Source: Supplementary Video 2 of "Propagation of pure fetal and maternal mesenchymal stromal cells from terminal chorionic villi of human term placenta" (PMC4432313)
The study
The authors dissect the tips of terminal chorionic villi (TCV) from human placentas collected at elective caesarean delivery at term, and test culture methods for obtaining mesenchymal stromal cells of fetal or maternal origin from this tissue.

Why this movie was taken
It is live imaging of the explant method. Minced TCV pieces are partly digested with trypsin, washed and plated on 0.1% gelatin-coated plastic in medium with 10% fetal bovine serum, at 37 °C and 5% CO2. Within 3-5 days the explants become rounded, three-dimensional bodies that the authors call spheroids; the dark body in the centre is one of these. The movie is a single transmitted-light view from an inverted live-cell microscope, with no fluorescent marker, so cell origin cannot be read from the images. The printed clock runs from 00:10 to 71:30, apparently hours:minutes, roughly 20 min per distinct frame. A scale bar is drawn but its length is not stated. The culture day at the start and the baby's sex are not stated.

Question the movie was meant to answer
What happens at the edge of a plated TCV spheroid and on the surface around it over about three days of culture?

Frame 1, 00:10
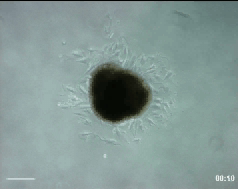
The spheroid is a rounded piece of terminal villus, the part of the placenta where fetal capillaries exchange gas and nutrients with maternal blood. In the intact villus, a syncytiotrophoblast covering with cytotrophoblasts beneath it encloses a core of fetal stromal cells, macrophages and capillaries in collagenous matrix. Mincing and trypsin probably breach that covering, giving the stromal cells a way out. Gelatin, together with adhesive proteins and growth factors from serum, then offers them a surface to grip and a stimulus to migrate and divide. The movie tests whether the spheroid keeps supplying cells to this surface, and how the population spreads.

Outgrowth is already under way at 00:10, so the first escape was not filmed. Thin, elongated cells surround the tissue on nearly all sides, many pointing outward like spokes, as expected of mesenchymal cells that crawled out from its edge. The fringe is uneven and only a few cell lengths deep, with a few cells further out and mostly bare plastic beyond. The spheroid is too thick and dense to show its interior, so its viability cannot be judged. Spindle shape suggests stromal cells but does not prove it, and cannot tell fetal from maternal; some outer cells could also have settled from the digest.

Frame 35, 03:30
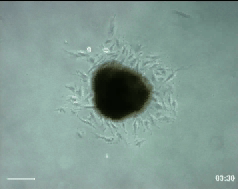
The cells around the spheroid are actively crawling and changing shape, but over these three hours they rearrange more than they advance. The outer limit of the fringe is almost where it was, while individual cells have turned, lengthened or shifted. A cell at the outer edge on one flank now sends a long, thin process onto bare plastic, and another stretches outward above the tissue. This fits mesenchymal crawling, in which actin-driven protrusions grip the gelatin and serum proteins and myosin contraction then pulls the body along, with frequent pauses and turns.

The fringe looks fuller, especially below the spheroid, but focus has also changed, so new cell exit is likely rather than proven. Bright, rounded bodies appear briefly in the fringe, with two present at 03:30. They could be cells rounding up to divide, but no daughter pairs are resolved, and loosened cells or floating debris would look similar. The spheroid itself keeps its size and outline.

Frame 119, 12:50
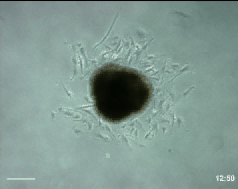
The outgrowing cells are now dispersing onto bare plastic, unevenly and by only about a cell length in nine hours. On the flank that earlier sent out the long process, cell bodies now lie about where its tip had reached, and one spindle cell sits apart from the fringe. Below the spheroid the limit has hardly moved. Above it, the outermost cell has stretched steadily into a very long, thin spindle, probably because its front advances while its rear still grips, though two cells end to end could look the same.

On the opposite flank, cells have gathered into two groups, leaving a nearly bare patch beside the tissue. Exit there is evidently not refilling the space, so supply is probably local and intermittent.

One cell below the tissue probably divides. It is spread at 07:50, bright and round from 08:10 to 08:50, dark and flattening at 09:10, and by 09:30 two short, parallel bodies lie in its place. Other bright bodies come and go without visible daughters. The spheroid has not visibly shrunk, so any cell loss is small relative to its bulk.

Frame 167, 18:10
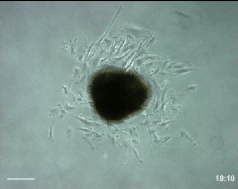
The population is both spreading and filling in, and one cell divides. Below the spheroid on one side, a spread cell rounds up by 17:10 and shows a dark bar across its middle at 17:30, as aligned chromosomes might. At 17:50 two bodies replace it, and by 18:10 they form a V. From rounding to splitting takes about 40 minutes, which fits mitosis; in HeLa cells it lasts about an hour [PMC3180452]. Adherent cells loosen their grip on the matrix to round up in this way [PMC10104879].

Above the tissue, the fringe has become denser and its spindle cells lie increasingly parallel. Crowded fibroblast-like cells often align this way by contact guidance. Bright spindles now abut the spheroid edge there, suggesting fresh exit, though cells returning to the tissue would look similar.

The upper side group has loosened, and cells now occupy part of the formerly bare patch, so that gap was temporary; they could come from the group or the tissue. Below, a spindle extends past the former limit, and outer cells on both lower flanks have moved further away. The spheroid keeps its size.

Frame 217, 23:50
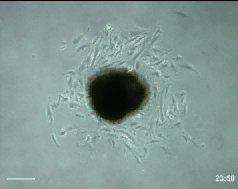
The outgrowth is reorganising and adding cells more than it is expanding, and its longest cell has pulled in. Above the spheroid, the outer part of that spindle came away from the fringe by 21:50, favouring either rear release or two cells parting, while its tip scarcely advanced. Between 22:50 and 23:10 it disappeared and a bright, rounded cell appeared near its inner end. The cell probably lost adhesion and contracted, perhaps to enter mitosis, though simple detachment fits too.

On the flank with the scattered outer cells, another cell very probably divides. It is rounded with a dark bar at 19:50, a bright doublet at 20:10, and two bodies that draw apart from 20:30.

Below the tissue, cells have aligned into a curved band that partly follows its edge, and on the opposite flank outer cells form a loose chain around a sparse patch. Spreading is thus not purely radial; contact between neighbours probably steers it. The spheroid's upper bulge has flattened, and its outline is now about 5% smaller in area than at 00:10, a slow change that tissue contraction, cell loss or a slight turn could give.

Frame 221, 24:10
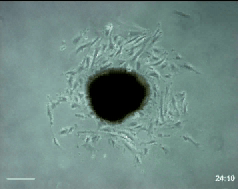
The outgrowth gains no ground in these 20 minutes; its cells change shape more than position, as expected when mesenchymal crawling is slow and protrusions come and go faster than cell bodies move. On the upper side, an outlying cell's long outward process has shortened or broken up, while a neighbouring spindle now looks longer, though two aligned cells could give the same appearance. Below the tissue on the sparse flank, two cells lie closer together, probably a chance encounter, since both were already present.

The bright, rounded cell at the outer edge above the spheroid stays in place, with an elongated body running from it toward the tissue. That makes free-floating detachment less likely, but it shows no split, so mitosis remains unproven.

The curved band and the loose chain persist, so these arrangements outlast individual shape changes. The spheroid keeps its outline; its darker interior reflects a brightness change, not tissue condensation.

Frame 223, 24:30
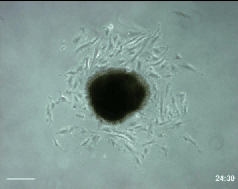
The outgrowing cells are still probing and reshaping, with little net advance in these 20 minutes. Below the spheroid on the sparse flank, a compact cell has stretched into a slanting spindle. The two cells that had drawn together nearby now form a longer, looser line, which supports a passing encounter rather than a lasting attachment. On the opposite flank, a few outer cells extend thin tips slightly further onto bare plastic while their bodies barely move. This fits actin-driven protrusion running ahead of myosin-powered body movement, though such fine tips are near the limit of what focus and contrast allow.

The bright, rounded cell above the tissue remains at the outer edge. It looks a little broader, but no two daughters are resolved, so division is still only a possibility.

The curved band and loose chain persist. The spheroid keeps its outline, and its interior looks lighter again, confirming that the earlier darkening was optical.

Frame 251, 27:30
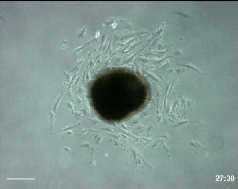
The outgrowth is filling in and remodelling its edge, with only patchy advance. On the sparse flank, the loose chain has resolved into one long spindle, or two end to end, at the outer margin, while more cells occupy the patch between it and the tissue. They may be new leavers, daughters or neighbours moving inward. On the opposite lower flank, an outlying spindle has shortened into a compact cell slightly further out, as when a rear grip is released and myosin contraction gathers the body forward.

The bright cell at the outer edge above the spheroid has now stayed bright for over four hours. Mitotic rounding usually lasts about an hour or less, so ordinary division becomes less likely than poor adhesion, stress or death. Better candidates are a cell beside the tissue's upper edge, bright from 25:50 to 26:50 and replaced by spindles at 27:30, and another in the fringe, bright since 26:30. Neither shows a resolved split. The spheroid keeps its size.

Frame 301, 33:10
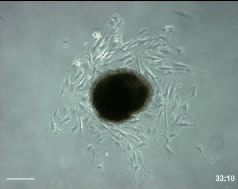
The outgrowth is dividing as well as advancing in narrow streams. On the upper part of the flank with the scattered outer cells, three neighbours round up in turn between 28:10 and 28:50. The first shows two dark bodies by 29:10-29:30, and another becomes a doublet at 29:30 and two cells at 29:50. The third draws out into a bright doublet at 29:30 and flattens by 29:50, though its second daughter is less clear. Each stays round for about 40 to 60 minutes, as in ordinary mitosis, so division is adding cells at this margin. Their near-synchrony could reflect shared ancestry or chance.

Below the spheroid, aligned cells reach clearly further onto bare plastic, and above it a plume of cells projects outward; crowding and contact guidance probably channel movement this way. The compact outlier on the lower flank has stretched again. On the sparse flank, the long marginal spindle has broken up or shortened, leaving cells grouped in a V below a reopened gap.

The long-bright cell above the tissue shrinks to a small ring that persists until about 31:50, over or beside a broad, flat cell, so whether it respreads cannot be told. Its neighbour in the fringe has stayed bright for over six hours and become a clump, making ordinary division unlikely. The spheroid keeps its size.

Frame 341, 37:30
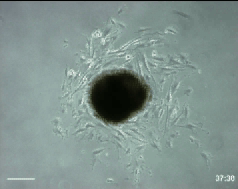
The outgrowth is shifting from compact streams to individual cells dispersing. The plume above the spheroid has loosened into separate spindles, and by 36:30 one cell lay beyond its former tip. Below, the stream has frayed into scattered cells without advancing its limit, so the channelling I described was temporary. Beside it, a compact cell separated from an elongated one and crawled steadily outward; the other re-formed a spindle. That fits a cell escaping contact with its neighbour. Cells also extend further on the flank with the scattered outliers.

A cell close to the tissue edge on that flank probably divides: it is round at 34:10 and 34:30, a bright doublet at 34:50, and replaced by short, parallel bodies at 35:10.

Other round cells are accumulating above the tissue. One, bright and ring-like from 35:10, persists for over two hours, and another from about 36:10 is still round. Neither resolves into daughters, so the older one looks more like weak attachment or stress than ordinary mitosis. A bright clump on the upper flank slides along the fringe, perhaps carried by neighbours. The spheroid keeps its size.

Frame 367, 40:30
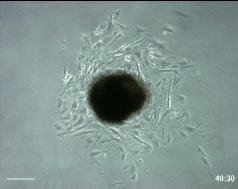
The outgrowth is filling in beside the tissue while its margin advances mainly through single cells. On the formerly sparse flank, more compact, broad cells now occupy the space beside the spheroid. Fresh exit, division or respreading of neighbours could each explain this; a bright cell at the tissue edge from 38:50 makes exit plausible. Just below, cells have lengthened into a parallel band, probably as crowding guides them.

On the opposite lower flank, the outlier and its trailing neighbour have closed up end to end, and the leading tip reaches further onto bare plastic. This shows that contact between outlying cells is made as well as lost. A compact cell far below the tissue has stretched into a spindle, so rounding need not mean death.

Above the spheroid, two ring-like cells stay round throughout, too long for ordinary mitosis. The cells just above the tissue now lie mostly along its edge rather than pointing outward, a change that has built up since about 26:30. The spheroid keeps its size.

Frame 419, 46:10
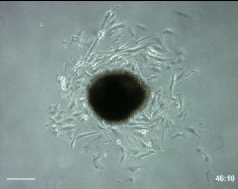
The outgrowth is gaining ground on some flanks while cells elsewhere align or pull back, and division is supplying new cells. On the sparse flank, a flat cell rounds up by 42:30, is still round at 43:10, and at 43:30 two short cells lie side by side in its place; they later move apart. On the opposite margin, a cell is round from 42:10 to 43:30, shows a dark bar at 43:50, and is replaced by two bodies by about 45:10, so it probably divides too.

Above the spheroid, loosely arranged cells have drawn into a long, straight strand by about 43:10, which then thins and reaches to the outer margin. Contact guidance and tension between attached cells probably straighten it. The neighbouring side bundle has grown denser as its outer tip shortened. On the flank with the scattered outer cells, cells spread further onto bare plastic.

The long-lived ring-like cell above the tissue fades from about 43:10 amid elongated cells, suggesting respreading rather than death. The two lower outliers have separated again as the leader crawls on, so their contact was temporary. The spheroid keeps its size.

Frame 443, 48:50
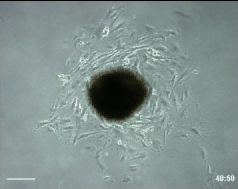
The population is dividing as well as migrating. Above the tissue, a cell is round at 46:50 and 47:10 and elongated into two lobes at 47:30; at 47:50 two bodies lie in line, and by 48:30 they have drawn apart as daughters do. Beside the lower flank of the spheroid, another cell is ring-like at 46:30 and 47:10 but has lost that form by 47:30, and bright spindles lie nearby by 48:50; this fits mitosis too, although its daughters cannot be followed.

The dividing cell rounds up next to the long straight strand while the strand's inner half is still present, and that inner half disappears only at 47:50. The loss therefore did not produce the round cell; the strand may have released its grip or been disturbed by its neighbour. The outer half remains, with a bright cell that stays round throughout, too long for ordinary division. Nearer the tissue, cells persist as a parallel band along its upper edge.

On the sparse flank, a spindle stretches further onto bare plastic. The two lower outliers have lined up end to end again, showing repeated contact. The spheroid keeps its size.

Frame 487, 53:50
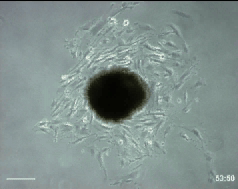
The outgrowing cells are aligning into longer bundles while their outer margin advances mainly above the spheroid. There, spindles have drawn into a straight bundle whose tip now reaches further onto bare plastic, and the band along the upper side flank has become longer and more parallel. Contact guidance probably keeps organising them. Far below, two compact cells approached each other and by 52:10 had become one long spindle or an end-to-end pair, so cells with little contact to the fringe remain motile.

The long-round cell above the tissue gains a bright companion by 50:30, but not by dividing: a flat neighbour, already separate at 49:30, rounds up in place from 50:10. Both stay round for over three hours, so weak adhesion or stress fits better than mitosis, and a spread cell can evidently become a long-round one. Small round bodies also appear among spindles on the flank nearer the lower outliers; division, detachment and floating debris look alike here.

The spheroid keeps its size, but its pointed corner has softened. Tissue contraction or a slight turn could explain that.

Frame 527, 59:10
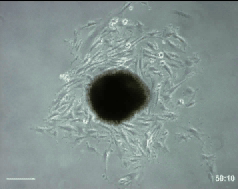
The outgrowth is gaining order more than ground by 58:10, the time on this frame's clock. On the flank opposite the lower outliers, spindles now form a continuous arc around the tissue, while one thin cell reaches a little further onto bare plastic. On the nearer flank, long spindles curve closely along the spheroid's edge. Crowding and contact guidance probably turn cells sideways here, where outward migration alone would make spokes.

On the nearer upper flank, a cell beside the tissue divides: it is round at 54:10 and 54:30, and at 54:50 two small bodies lie in its place and then drift apart. Far below, the long spindle or pair contracts into a compact, bright form by 54:30, elongates again by 56:30, and ends as a broader group, possibly two cells side by side. Division is possible, but so is rearrangement of an existing pair. Round cells below the tissue give way to spindles, favouring respreading over death.

The two bright cells above have stayed round for over seven hours, so weak adhesion or stress fits better than mitosis. The spheroid keeps its size, and its corner is pointed again, so the softening I noted was probably a slight turn or focus change rather than lasting contraction.

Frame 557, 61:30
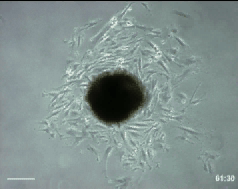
The population is probably still dividing while it crawls, and some rounded cells persist. Within the parallel band above the spheroid, a cell is round at 60:10 and 60:30, elongated or doubled at 61:10, and lost among spindles by 61:30. The timing fits mitosis, but no daughters can be followed. Another cell beside the tissue's upper edge is already bright at 58:10 and stays compact throughout, so at over three hours it is a poor mitotic candidate. On the flank nearer the lower outliers, a round cell flattens by 59:10 into a broad, two-lobed form, possibly a late division.

Further out, the two long-bright cells move apart after 60:30, and both are now dimmer and abut elongated forms. Renewed adhesion would explain this better than death, though neighbours could be pushing them.

On the flank opposite the lower outliers, the arc is breaking up as one spindle sends a tip outward onto bare plastic, so the sideways alignment there is reversible. The lower outliers gather into a compact, branching group without advancing.

The spheroid keeps its size, and its corner softens again, probably from a slight turn.

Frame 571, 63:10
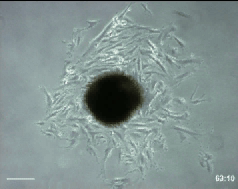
The outgrowth is remodelling in place, with cells gathering in and swinging sideways while the outer limit hardly advances. On the upper side flank, an outlying spindle has contracted into a compact, three-cornered cell. Further down that side, a cell that pointed outward now extends a process along the margin. The straight bundle above has lengthened inward toward the tissue, probably as neighbours align end to end.

The two long-bright cells have drawn together again and remain round, so their parting was not stable and the respreading I proposed looks premature. The cell at the tissue's upper edge is still bright after about five hours. On the opposite upper flank, a ring-like cell pressed against spindles dims slightly but stays round throughout. None of these keeps to mitotic timing, so weak adhesion or stress is likelier.

Beside the spheroid, a cell now shows a broad, rounded end and a long tail, probably lamellar spreading. The spheroid keeps its size but is sliding slightly toward the sparse flank, further than the cells around it.

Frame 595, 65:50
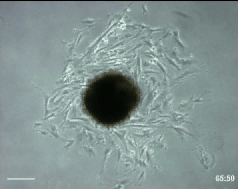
The outgrowth is still reshaping with little net advance, with one new division candidate above the spheroid. Within the straight bundle, a cell is round at 63:50, still round an hour later and elongated or doubled by 65:10. The sequence fits mitosis, but stacked neighbours could mimic daughters. In the spindles on the side nearer the lower outliers, the ring-like cell seen earlier stays single and round throughout, far too long for division, while other spindles brighten beside it. The long-bright pair further out also stays rounded.

Shape changes prove reversible again: the three-cornered outlier has stretched back into a spindle. Beside the spheroid, the broad-ended, long-tailed cell loses that form by 64:30, so its spreading was brief. On the opposite flank, a marginal cell now lies along the edge while a thin process reaches onto bare plastic. The lower outliers flatten without advancing.

The spheroid keeps roughly its size but goes on shifting toward that flank, by about a tenth of its diameter since 60:10, while the cells around it move much less. It also loses its pointed corner. Attached cells may be pulling it, though passive rolling would look similar.

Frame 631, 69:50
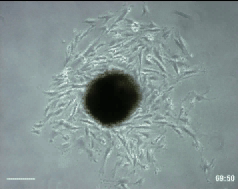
The outgrowth is loosening into separate cells and regaining ground on its lower and side margins. Above the spheroid, the straight bundle thins and by 69:50 has broken into separate spindles, so its alignment was temporary; cells probably released their end-to-end contacts. The long-bright pair beside it draws into one ring-like body by 67:10, then shifts sideways while staying round, as weakly attached cells carried by moving neighbours might.

On the flank opposite the lower outliers, marginal cells that lay along the edge have given way to spindles pointing outward. Just below, two outlying cells that were separate at 65:50 draw together, touch at 67:50 and lie side by side as short bodies from 68:30 to 69:50. This is an encounter between existing cells, although the pair could pass for daughters in a single frame.

On the other lower flank, a stream of spindles reaches toward the lower outliers, which stretch out and end as a branched, star-like form still on bare plastic. The spheroid's slight shift has not clearly continued, which weakens the idea of steady pulling.

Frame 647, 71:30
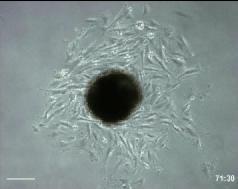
The outgrowth ends the movie still motile, aligning above the spheroid and pulling in at its outer tips. Spindles along the tissue's upper edge have drawn into longer, more parallel arcs, probably through crowding and contact guidance, so order returns soon after the straight bundle broke up. The branched outlier far below retracts its arms into a broader, less spiky body, and another outlying cell beside the spheroid loses its long process, as when adhesions release and myosin contracts the cell.

On the opposite flank, the two neighbouring outliers remain distinct, one broad and one smaller, still touching. Two cells above stay round, favouring weak adhesion or stress over mitosis.

After about 71 hours the spheroid is rounder and about 10% smaller in outline area than at 00:10, while the surrounding outgrowth covers roughly three times its starting area. Migration is clear and several divisions were resolved; continued exit is likely, but the shares of each, and fetal or maternal origin, cannot be read here.

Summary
The spheroid acts as a source of motile, spindle-shaped cells, and those cells divide once outside. They probably grip gelatin and serum proteins, extend actin-driven protrusions and pull their bodies forward by myosin contraction. At 00:10 a shallow, uneven fringe, partly spoke-like, already surrounds the tissue. By 24:10 cells are more numerous and lie further out, with curved bands and sparse patches. By 40:30 they fill much of the space beside the tissue, those just above it lie along its edge, and single cells lead onto bare plastic. At 58:10 many cells lie in bundles running along the tissue edge. By 71:30 a broad, denser population encircles the spheroid. The outgrowth covers about three times its starting area, and on most sides its reach has grown from about half a spheroid diameter to about one. Bright, rounded cells appear throughout: some round up and split within about an hour, while others stay round for many hours.

The spheroid itself changes slowly. It loses its upper bulge by 24:10 and its pointed corner by 71:30, ending rounder and about 10% smaller in outline area.

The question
Spindle-shaped cells surround the plated spheroid, crawl outward and become more numerous over three days, making a continuous but uneven outgrowth. The movie answers this clearly for spreading and filling-in: compare 00:10, 24:10, 40:30 and 71:30.

It answers partly where the added cells come from. Division is one source: a cell rounds up and two bodies replace it around 17:10-18:10, 19:50-20:30, 28:10-29:50 (at least two of three neighbours), 42:30-43:30, 46:50-47:50 and 54:10-54:50. Cells abutting the tissue edge suggest continued exit, but no exit is resolved, so the shares of exit and division stay unknown. The first escape preceded filming. Spindle shape and crawling fit stromal cells, but the movie cannot establish mesenchymal stromal identity, or fetal versus maternal origin.

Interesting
1. The spheroid rounds up and its outline shrinks by about 10%. This could reflect actomyosin contraction, cell loss or turning. Spheroids containing mesenchymal stem cells also shrink in culture, which has been attributed to actomyosin contractility [PMC6189739], and the spheroid in this paper's other movie becomes rounder and smaller too. I am confident of the change, but not of the cause. Three-dimensional imaging with surface landmarks would detect turning, myosin inhibition would test contraction, and cell counts would measure loss.

2. Cells above the tissue turn from partly outward-pointing to edge-following between about 24 and 38 hours and stay so to the end, although individual bundles form and break up. Around the whole spheroid, edge-following is strongest at about 30-35 hours and then relaxes. Crowding, deposited matrix or tension from the tissue could guide them. I am confident of the alignment, but not of its driver. Tracking, fibronectin and collagen staining, varied cell density and removal of the spheroid would separate these.

3. Some cells stay round for many hours, notably the bright pair from 50:30, one of which was a flat neighbour that rounded up at 50:10. They could be weakly attached, stressed, arrested in mitosis or another cell type, such as placental macrophages. I am fairly sure that rounding persists, though identities could switch between frames. A live chromatin label, a death dye and CD163 staining would help.

4. Three neighbouring cells round up within 40 minutes of each other at 28:10-28:50. Shared ancestry, a local signal or chance could explain this. Lineage tracking from earlier frames at higher resolution would decide.

